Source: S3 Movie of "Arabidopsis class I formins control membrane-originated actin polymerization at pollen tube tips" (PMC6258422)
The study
The authors use Arabidopsis T-DNA insertion mutants of two formin genes, AtFH3 and AtFH5 (formins are actin-nucleating proteins), and examine actin filaments, vesicles and growth in pollen tubes germinated in vitro.

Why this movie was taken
It is one of four matching photobleaching (FRAP) movies of wild type, fh3-1, fh5-2 and the fh3-1 fh5-2 double mutant. This one is a single fh5-2 pollen tube (AtFH5 knockout) expressing YFP-RabA4b from the Lat52 promoter; green marks RabA4b-positive transport vesicles. The methods say the apical region was bleached for 3 s with 488 nm and 405 nm lasers, then followed by confocal microscopy. One panel, tip to the right. Frames are 2 s apart; the printed clock runs from -6 s to 192 s, with negative times presumably before the bleach. Playback 10 frames per second. Scale bar 10 µm.

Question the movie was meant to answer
After the tip region is bleached, does the vesicle signal there change over time, and if so how fast and where?

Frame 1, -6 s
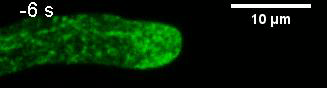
This fh5-2 pollen tube is a single cell that extends only at its tip, by fusing secretory vesicles carrying wall material and membrane with the apical plasma membrane. YFP-RabA4b labels a pool of these trans-Golgi-derived and recycling vesicles. In other work on pollen tubes, myosins carry organelles and vesicles along actin cables in the shank, and finer filaments nucleated at the apical membrane by formins help gather vesicles at the tip, while exocytosis and endocytosis keep turning the pool over. AtFH5 is one of those membrane-anchored formins; here it is missing, though AtFH3 should still be present.

Before the bleach, the tube still concentrates RabA4b vesicles in its apex: the signal is dense through roughly the last 6 µm, about one tube width, and strongest along one flank of the dome. Losing AtFH5 therefore does not abolish apical accumulation, although one frame cannot show how fast the pool is replaced. Behind it, RabA4b lies in scattered puncta and lengthwise streaks, probably vesicles or larger compartments aligned with actin cables.

Bleaching will erase the fluorescence of the resident apical pool without removing the vesicles, so any returning signal should report unbleached RabA4b arriving, mainly on vesicles but possibly also by exchange through the cytosol.

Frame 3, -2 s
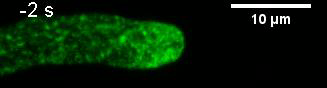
The apex holds its RabA4b pool while the vesicles and compartments in and behind it keep moving, so the accumulation is probably a dynamic balance of delivery, retention and removal rather than a static deposit. In the shank, the lengthwise streaks seen at -6 s are gone within 2 s and mostly puncta remain by -2 s. Transport without AtFH5 is therefore still active, probably myosin-driven along actin, but too fast at this sampling to follow individual carriers or assign their direction.

The apical pool stays dense, and its flank bias persists through all three time points. Small RabA4b-poor patches now interrupt its rear, perhaps larger organelles displacing vesicles, or simply vesicles shifting through the focal plane.

The apical edge advances about 0.3 µm in 4 s, which would fit continuing tip growth of roughly 4–5 µm/min, although so small a shift could include drift.

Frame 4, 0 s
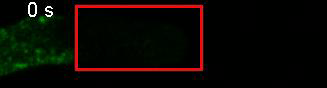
The bleach has erased the fluorescence of the tube's RabA4b pool without, as far as one can tell, removing the vesicles: the dome persists as a barely visible outline in its former place. The bleached zone is larger than the apical pool, reaching about 13–14 µm back from the tip, so the subapical region where vesicles might wait or recycle is darkened too. Bright RabA4b must therefore cross several micrometres of bleached cytoplasm before it can refill the apex.

Behind the boundary, puncta remain bright, so the shank still holds an unbleached supply. It is uneven: labelled puncta reach the boundary along one flank, while the opposite side is dark for a few micrometres behind it. Bleached vesicles may have moved rearward there while labelled ones advanced along the other flank during the 3 s bleach, but scattered laser light or a focal shift could contribute. No recovery is visible yet, so this is the near-zero baseline for measuring delivery without AtFH5.

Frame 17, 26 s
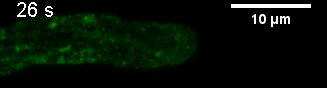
Labelled RabA4b is returning to the fh5-2 apex, in overlapping steps, so delivery continues without AtFH5. By 4–8 s a faint haze appears in the apical 6–8 µm while the zone behind it stays darker. It could be vesicles too small or dim to resolve, arriving along the cortex, or cytosolic RabA4b loading onto bleached vesicles gathered there; partial reversal of YFP bleaching could also contribute.

Between about 8 and 20 s this haze spreads rearward along the tube's axis, its rear edge retreating from about 6 to 12 µm behind the tip at roughly 0.5 µm/s. The core of the bleached zone is therefore refilled partly from the apical side, as expected if material that reaches the apex flows back through the centre, as in other pollen tubes (PMC7744591). Meanwhile bright puncta enter from the shank, clearest along the flanks from about 14 s, and by 22–26 s they populate the subapex. This fits myosin-driven transport along cortical actin cables.

At 26 s the apex averages about as bright as the shank and holds only a fifth or so of its pre-bleach signal, so the dense pool has not re-formed. The tip has advanced about 1.2 µm, perhaps underestimated because its bleached edge is so dim.

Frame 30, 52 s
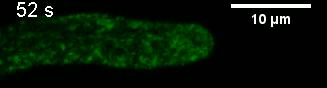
The fh5-2 tube is rebuilding a labelled RabA4b pool at its apex, so vesicle gathering there, not only delivery, works without AtFH5. Patches appear at the apical flanks by 30 s and along one side of the dome by 34 s. By 38 s RabA4b is enriched across roughly the last 5 µm, while the cytoplasm behind stays darker. Behind the apex, puncta near both edges of the tube drift forward at about 0.1–0.2 µm/s, while signal in the core shows a weaker rearward drift. This supports arrival along the cortex, as on cortical actin in other pollen tubes, over an even advance from the shank; AtFH3 probably helps sustain the actin needed.

From 44 to 52 s, puncta and clumps also fill the subapex, erasing the bleach boundary, and the apex exceeds most of the shank. The pool has regained its place but not its content: at 52 s it holds only about a third of its pre-bleach signal.

The tip advances about 2 µm in 26 s, or 4–5 µm/min. From just before the bleach to 52 s it averages 4 µm/min, so the slower advance just after bleaching may partly reflect the dim edge.

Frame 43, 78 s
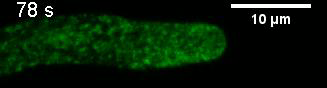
The fh5-2 tube keeps adding labelled RabA4b, and its enriched zone now extends backward instead of staying confined to the tip. At 56 s the fine-textured pool fills about the last 6 µm, roughly its pre-bleach length, though at only about 40% of its pre-bleach signal, with sparser clumps behind. Between 60 and 70 s the subapex brightens, especially along one flank, and by 78 s enrichment reaches about 11–12 µm back, with little contrast between apex and subapex. The apical pool itself rises to nearly 60%.

Delivery into this region probably exceeds loss by exocytosis and rearward transport. Two opposed streams feed and drain it: puncta near the tube's edges move forward at about 0.2–0.3 µm/s, while signal along the axis moves rearward. The brightening subapex is therefore probably a mixture of newcomers on their way in and vesicles already on their way back. Without AtFH5, apical actin may confine vesicles less tightly, but that is a guess. The shank remains full of puncta, so supply is not visibly exhausted.

The tip advances about 1.7 µm, or 3–4 µm/min: growth continues during refilling, somewhat below the previous interval.

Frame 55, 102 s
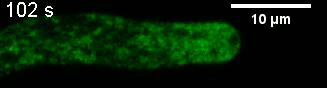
The fh5-2 tube concentrates RabA4b in a compact apical pool again because its apex keeps gaining signal while the cytoplasm behind does not. The last 6 µm rises from nearly 60% to about 70% of its pre-bleach level, whereas the subapex, 6–13 µm back, turns clumpy but stays about as bright as at 78 s. From 94–100 s the apex is therefore clearly denser than the cytoplasm behind it. Cortical puncta still move forward and axial signal still moves rearward, so the apex is probably holding more of what passes through, rather than the subapex emptying. This weakens my suggestion that losing AtFH5 loosens confinement: the backward extension looks more like an early stage of refilling.

A RabA4b-poor zone also forms inside the dome. A dark arc at 86 s becomes a roughly 1 µm spot by 90 s, then advances with the tip and comes to lie almost against the apical membrane, with a thin labelled rim in front. A small vacuole or other unlabelled organelle could be excluding vesicles, or local fusion could be outpacing supply. Leftover bleached vesicles are less likely, since labelled RabA4b had already refilled this area.

The tip advances about 1.6 µm, or 4 µm/min, so the gap does not halt growth.

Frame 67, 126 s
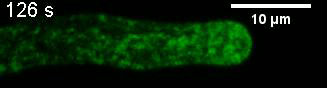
The fh5-2 tube now holds its RabA4b pool roughly steady while growing, suggesting that supply to the apex and loss from it have come close to balance. The dense zone stays within about the last 5–6 µm and moves forward with the tip, at about 70% of its pre-bleach signal at both 102 and 126 s. Its contents are still being exchanged: patches change between time points, clumps persist in the subapex, and behind the pool puncta near the edges move forward at about 0.1–0.2 µm/s while axial signal moves rearward at about 0.3 µm/s. The plateau is a throughput, not a standstill. Staying below the starting level could reflect bleached molecules still in circulation or fading during imaging.

The RabA4b-poor spot under the apical membrane remains distinct to 108–110 s, breaks into a diffuse dim area by 114–116 s, and is partly occupied by labelled patches by 122–126 s. This weakens the vacuole explanation and better fits a temporary local shortage of vesicles, though an organelle leaving the focal plane remains possible. A thin labelled rim persists at the dome, probably vesicles near the membrane or RabA4b on it.

The tip advances about 1.6 µm, or 4 µm/min, so growth continues with the pool unevenly filled.

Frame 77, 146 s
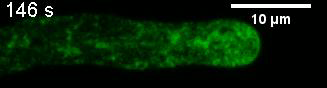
The fh5-2 tube refills the gaps in its apical RabA4b pool while growing, so delivery still keeps up with what exocytosis and rearward transport remove. The pool is patchy at 126 s, with a dim area still under the dome at 130 s. From 132 to 142 s, fine-textured signal occupies most of the last 5–6 µm, supporting a temporary vesicle shortage over a lasting organelle there. Small RabA4b-poor patches remain, including one at the pool's rear flank at 146 s.

Around 132–140 s, clumps form a loose axial band joining the apex to the cytoplasm behind. Over this interval puncta near the tube's edges move forward at about 0.2 µm/s, while signal in the core tends to move rearward, near 0.5 µm/s. The band is therefore probably part of a central return path, as in the reverse-fountain streaming of other pollen tubes (PMC7744591). By 146 s the shank has fewer scattered puncta and more clumps and streaks, perhaps from clustering along actin or a focal change.

The tip advances about 1.1 µm, or 3–3.5 µm/min, so the fuller pool brings no faster growth.

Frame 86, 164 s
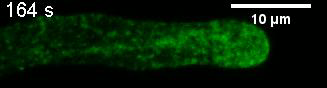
The fh5-2 tube sends RabA4b rearward along its axis while keeping a dense apical pool. At 150–152 s, clumps fill the subapex to about 12 µm behind the tip, a second rearward extension like the one at 78 s. From 154 s they begin to align, and by 158 s a nearly continuous streak runs along the middle of the shank from the rear of the pool, persisting in patchier form to 164 s. Signal within this central region travels away from the tip at roughly 0.5–0.8 µm/s, while puncta near the tube's edges creep forward at 0.1–0.2 µm/s. The streak is therefore probably a return stream of many vesicles, or larger RabA4b compartments, sharing a track, most likely an actin bundle; unlike the pre-bleach streaks, which vanished within 2 s, it lasts about 10 s. Forward flow at the cortex and return through the core is the reverse-fountain pattern known from other pollen tubes (PMC7744591), so this circulation does not require AtFH5.

The pool fills the last 6–7 µm, with a sharper rear edge by 164 s, so many vesicles stay confined even as others leave. The tip advances about 1.3 µm, or 4 µm/min, so growth continues at its earlier pace.

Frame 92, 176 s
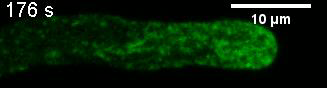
The fh5-2 tube keeps its central RabA4b route in use, but the route reshapes as it persists. The axial streak stays recognisable to about 170 s, roughly 12 s after it became nearly continuous. By 172 s a curled clump has formed between it and the pool, and by 174–176 s oblique, branching strands lie 14–20 µm behind the tip. Vesicles probably share a track that bends, splits or is remodelled, or cytoplasmic flow carries them into new alignments. Signal along the axis still moves mainly rearward, at roughly 0.3–0.6 µm/s, while the edges move forward, so the changing shape does not interrupt the return flow.

The apical pool also rearranges without dispersing. Its rear edge blurs at 166–168 s and is distinct again by 176 s about 7–8 µm back, except along one flank, where the rear is dimmer. Inside the dome, fairly even signal becomes patchy, with dense clumps near the membrane, probably local mismatch between supply and removal.

The tip advances about 0.9 µm, or 4.5–5 µm/min, so these rearrangements do not interrupt growth.

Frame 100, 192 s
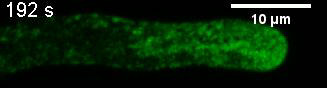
The fh5-2 tube ends the movie with a dense apical RabA4b pool and an axial vesicle route that has broken up and re-formed. The oblique strands shift between 178 and 182 s, and only clumps are clear by 186 s. At 190 s a bright streak inside the pool lies in line with clumps behind it, and by 192 s they form a band from about 5 to 20 µm behind the tip. Axial signal still moves rearward, at about 0.4 µm/s, and puncta near the edges move forward, so the band is probably the return stream gathering again along actin or in flowing cytoplasm.

The pool's rear breaks into patches and refills, so exchange continues. The shank behind the band looks sparser, perhaps from net forward redistribution, imaging bleaching or focus. The tip advances about 1.3 µm, or 4.5–5 µm/min.

Without AtFH5, then, labelled signal returned within seconds and an enriched apex was visible by about 40–55 s, but with only about a third of its former signal; half was regained at about 70 s, and the pool ends near 80%. In the matching wild-type movie half is regained at about 50 s, so refilling may be slower here, but one tube of each, bleached over different lengths, cannot establish it. AtFH3 probably supports what remains.

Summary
This fh5-2 pollen tube grows by fusing vesicles at its tip, some labelled by RabA4b, while transport behind the apex replaces them. Before the bleach, RabA4b was densest in the last 6 µm. The bleach darkened about 13 µm, making later signal mainly a report of unbleached protein arriving. Faint apical haze appeared by 4–8 s and spread rearward along the axis until about 20 s, while puncta entered along the flanks, clearest from 14 s. Apical enrichment was clear by 38 s and near its former length, but only 40% of its former signal, by 56 s. Enrichment extended rearward around 78 s, then the apex outgrew the subapex and stood out by about 100 s. The pool then levelled off at 70–80%, with a temporary vesicle-poor patch under the dome. Throughout, puncta near the tube's edges moved forward at 0.1–0.3 µm/s and axial signal moved rearward, at up to 0.5–0.8 µm/s in the streaks around 150–165 s. This is the reverse fountain known from other pollen tubes (PMC7744591). The tip advanced about 13 µm in 198 s, averaging 4 µm/min. Delivery, gathering and circulation therefore work without AtFH5, probably helped by AtFH3.

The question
Yes: RabA4b signal returns, first as apical haze, then as puncta along the flanks, then as a pool in the last 5–6 µm. In a region following the tip it regains about 20% of its pre-bleach signal by 26–30 s, a third by 50 s, half by about 70 s and 70% by 100 s, then changes little and ends near 80%. Recovery is thus a steady climb over about 100 s, and the pool's shape returns before its content. Imaging fade may lower the final value. In the paper's matching movies, measured the same way, one wild-type tube regains half at about 50 s, the double mutant at 85 s and fh3-1 at 115 s. This fh5-2 tube lies between wild type and the others, but these are single tubes with different bleach lengths, so the ranking is only suggestive.

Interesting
First, haze returned to the apex before the subapex and then spread backward through the core at about 0.5 µm/s. Vesicles too dim to resolve may reach the tip along the cortex and return centrally, or cytosolic RabA4b may load onto bleached vesicles that then flow back. I am confident of the pattern, not the cause. Faster imaging, whole-tube bleaching to test YFP reversal, and a photoconvertible RabA4b would separate these.

Second, an axial vesicle band formed, reshaped and reappeared, with net rearward motion along the axis. It looks like an intermittent surge of the return stream, and a similar band appears in the wild-type movie, so it is probably not caused by losing AtFH5. I am fairly confident of the direction, but not that its vesicles came from the apex; photoactivating RabA4b there, with an actin marker, would test this.

Third, the tube just behind the dome narrowed from about 6 µm before the bleach to 5 µm at 80–100 s, then widened to about 6 µm from 138 s on. The wild-type tube narrows similarly after bleaching, so AtFH5 loss is an unlikely cause; light exposure, reduced wall delivery or focus could contribute. Whether the later widening is special to fh5-2 is uncertain. Imaging unbleached tubes in three dimensions with a wall stain would test it.

